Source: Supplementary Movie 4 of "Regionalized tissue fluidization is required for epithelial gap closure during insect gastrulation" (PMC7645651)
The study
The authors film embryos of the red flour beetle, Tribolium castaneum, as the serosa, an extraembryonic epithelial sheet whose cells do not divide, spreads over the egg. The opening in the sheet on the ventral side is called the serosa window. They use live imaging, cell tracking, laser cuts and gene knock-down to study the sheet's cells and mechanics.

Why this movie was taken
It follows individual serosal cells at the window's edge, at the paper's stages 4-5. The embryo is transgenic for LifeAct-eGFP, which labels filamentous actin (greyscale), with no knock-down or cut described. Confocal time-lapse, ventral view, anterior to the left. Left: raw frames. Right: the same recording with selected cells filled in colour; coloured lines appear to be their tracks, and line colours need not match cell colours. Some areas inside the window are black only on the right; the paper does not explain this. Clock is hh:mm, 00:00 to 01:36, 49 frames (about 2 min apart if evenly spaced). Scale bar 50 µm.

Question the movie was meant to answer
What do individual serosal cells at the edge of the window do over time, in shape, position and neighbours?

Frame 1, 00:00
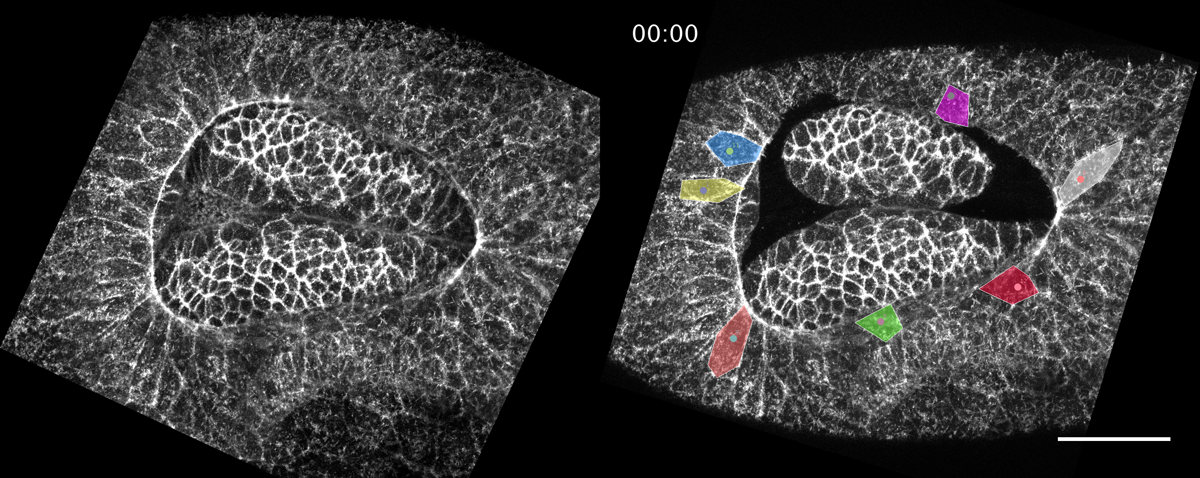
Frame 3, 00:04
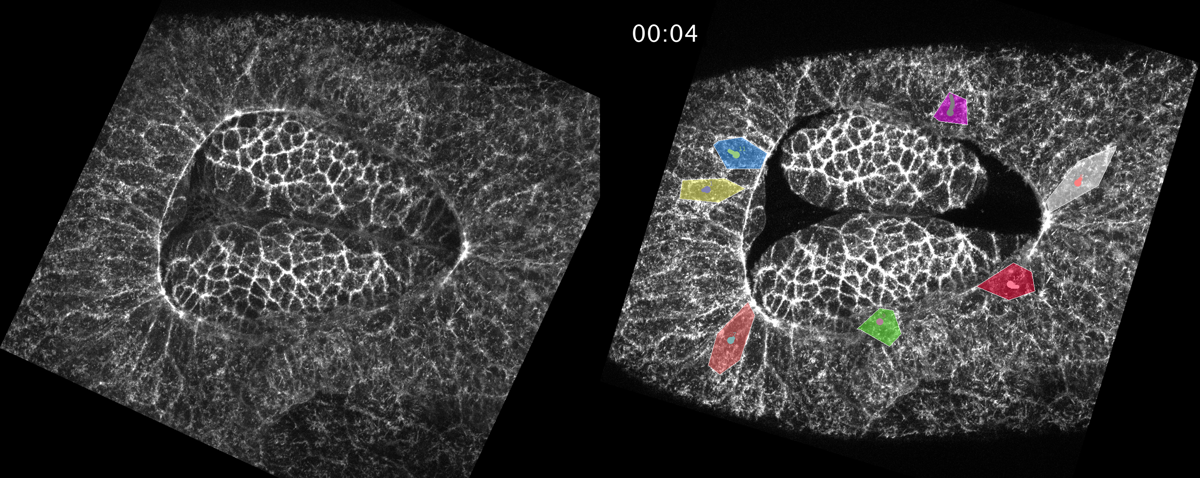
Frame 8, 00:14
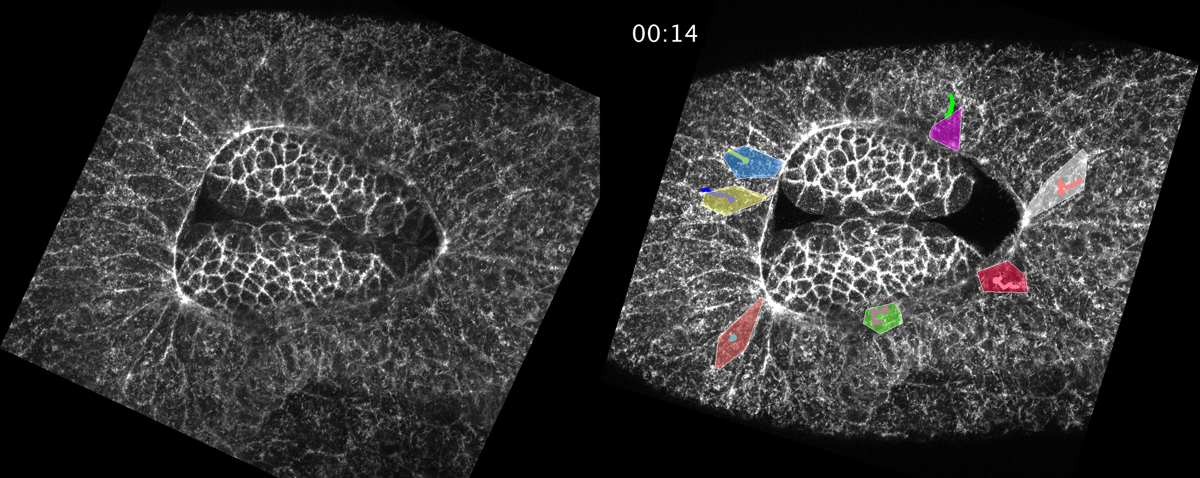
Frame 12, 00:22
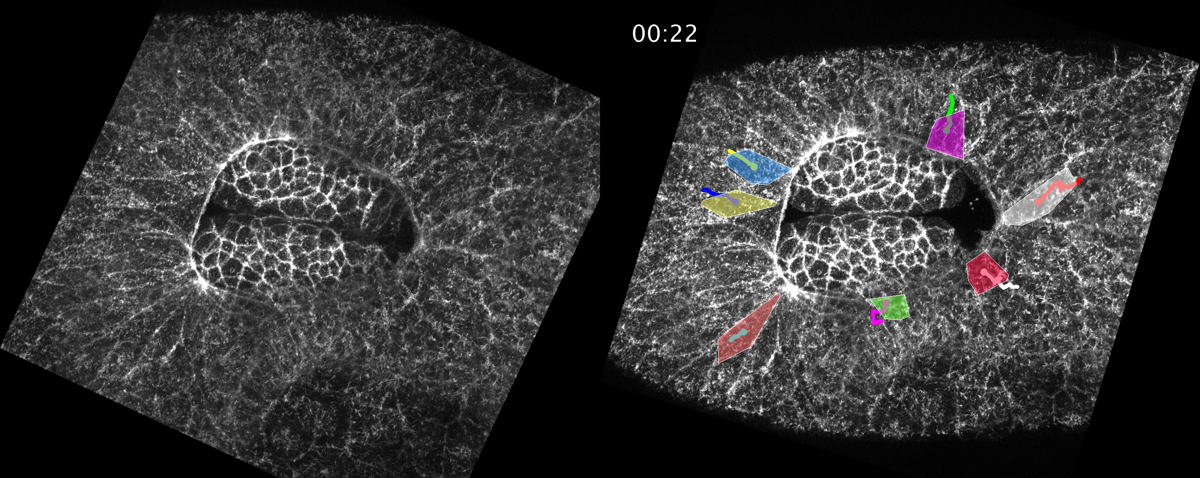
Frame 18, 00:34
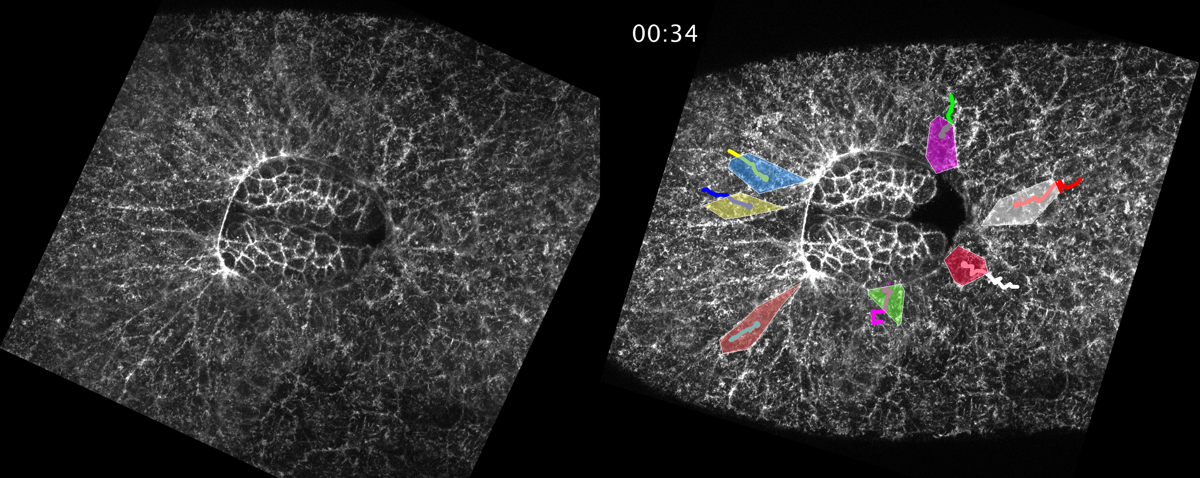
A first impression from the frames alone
The rim end that travels farther has the weaker actin signal. Seen: the posterior rim covers about 1.6 times the distance of the anterior rim, yet after about 00:22 its LifeAct band is much fainter than the anterior one. The broad-fronted marked cell moves far anteriorly, while the anterior marked cells mostly stretch in place. Inference: the posterior sheet may yield or flow more easily, or be carried by a fold, while the anterior sheet is held. Rim actin then would not predict local speed. Anchoring is a guess from other work on this embryo.

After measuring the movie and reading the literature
Fainter end of closing tissue hole moves farther
In one filmed beetle embryo, the back edge of the outer tissue's last opening travels about one and a half times as far as the front edge even though its visible actin band fades for about half an hour, while the tissue behind it streams forward and the tissue behind the front edge barely moves.

The serosa closes over the beetle egg by shrinking a window lined with an actin and myosin cable. The first reader saw that the posterior rim travels farther than the anterior one although its actin is weaker. Both parts hold in this one embryo, with a correction to the timing. Why they hold is untested: no cut, z-stack or knock-down here compares the two ends.

In Movie 4 the posterior rim covers 78.8 µm and the anterior rim 50.9 µm between 00:00 and 01:06, a ratio of 1.55. The actin bands start equal (105 and 110 grey levels above the sheet at 00:00-00:14). From 00:22 to 00:44 the anterior band is 117 and the posterior 31, no stronger than chance ridges in plain sheet. The posterior band then recovers, and by 00:56-01:06 it matches or exceeds the anterior one. Sheet brightness behind the rims is matched.

The fading does not explain the speed. The posterior rim is already faster while the bands are equal (1.07 against 0.83 µm/min), and it does not slow when its band fades (1.41). What differs is the sheet: 36 µm behind the posterior rim tissue flows forward at 0.47 µm/min, and at the same distance anteriorly at 0.03. Anterior cells are not simply held: the blue cell moves 19 µm while it lengthens, against 35 µm for the crimson posterior cell.

Some results point the other way. Anterior actin and speed do correlate over time (rho 0.45), and in the last ten minutes both actin and speed are similar at the two ends.

Movie 8, a second embryo with labelled myosin, shows a strongly enriched anterior rim and no measurable posterior enrichment, yet the rims travel 43 and 46 µm. That agrees that enrichment does not set speed, but does not repeat the unequal travel. Posterior-side sheet again flows forward while anterior patches show little net flow. Posterior travel clearly dominates in 3 of 5 other movies.

The paper already plots the uneven travel in Fig 4c, and others describe a posterior fold advancing anteriorly. I did not find a comparison of rim actin with rim speed.

Whether the posterior cable truly weakens is unresolved. Rim cells often bend inwards and a light-sheet panel shows a bright posterior segment at Stage 4, so folding out of view could explain the fading. Anchoring of the anterior sheet and easier yielding of the posterior sheet are inferences.

I judge this a real, modest observation: a quantified detail of known posterior-led closure. Paired cuts and z-resolved actin and myosin would decide it.

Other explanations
1. The posterior band is hidden rather than weak: the rim dips or curls under the sheet at 00:20-00:54. About 45% as a main cause of the fading; compatible with the kinematics. For: the paper says cable cells often bend inwards over the rim; the band reappears at 00:46-01:06; the light-sheet Stage 4 panel shows a bright posterior segment. Against: the integrated band also falls, 615 to 100, without broadening (effective width 5.5 to 4.7 px), and Movie 8 posterior myosin is unmeasurable through 00:47. No z-stack, so it stays open.
2. Anterior anchoring to the egg envelope through integrin. About 45% as the cause of the stationary anterior sheet. For: near-zero flow 36 µm behind the anterior rim; the paper cites attachment of the blastoderm to the envelope. Against: no knock-down or envelope marker; a stiffer or already compacted sheet looks the same.
3. A locally weaker cable lets the posterior rim move faster. About 10%. Against: speed was already higher when actin was equal. For: the gap widens while the band is faint (1.41 v 0.94).
4. Sample drift. About 5% for Movie 4: drift would move both sheets the same way, but the anterior sheet is still. In Movie 8 the ratio of 1.09 is too close to 1 to exclude it.
5. Bleaching or depth attenuation of the whole posterior side. About 5%: sheet brightness is matched.

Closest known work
Nearest: PMC7645651 (source, opened): same process; plots the uneven travel (Fig 4c) and a heterogeneous cable. Left as new: the numbers for rim actin against speed at the two ends, the temporary fading, and the contrast in sheet flow.
PMC6794076 (Fog in Tribolium, opened by passages): the posterior amniotic fold moves anteriorly over the ventral face to meet an anterior fold that forms independently, and cells leave the boundary all along its length during window closure. Same posterior-led movement; no rim intensity against speed in the passages read.
PMC11274815 (zen1 dilution series, opened by passages): an anteriorly advancing ventral amniotic fold, and final closure with a cable plus minor anterior and lateral folds. No rim actin comparison in the passages read.
PMC6047830 (Tribolium fate map, opened by passages): mentions a cable at window closure only.
The envelope-attachment study (the paper's reference 30, recalled as integrin-based anterior-ventral attachment) was not found in two searches and not read; it is a lead.

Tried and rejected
First rim trace strayed off the posterior edge at 00:26-00:40; reseeded from enlarged frames and repeated. The first flow run used that trace; repeated with a known-shift test. Whole-field bleaching or attenuation rejected by matched sheet brightness. Drift in Movie 4 rejected by the still anterior sheet. Speck-based drift check in Movie 8 failed, as the detector jumped between specks; corner patches used instead, of which one gave no result. Movie 2 automatic window extent: frame 27 repeats frame 25's value and frame 30 repeats 29's, so only the trend is used: anterior edge 170 to 216 px, posterior 503 to 250 px over frames 23-35, in projected coordinates. Rim actin against speed over time: anterior rho 0.45 (p 0.016, against the reading), posterior -0.34 (p 0.08); serially dependent, so not proof either way.

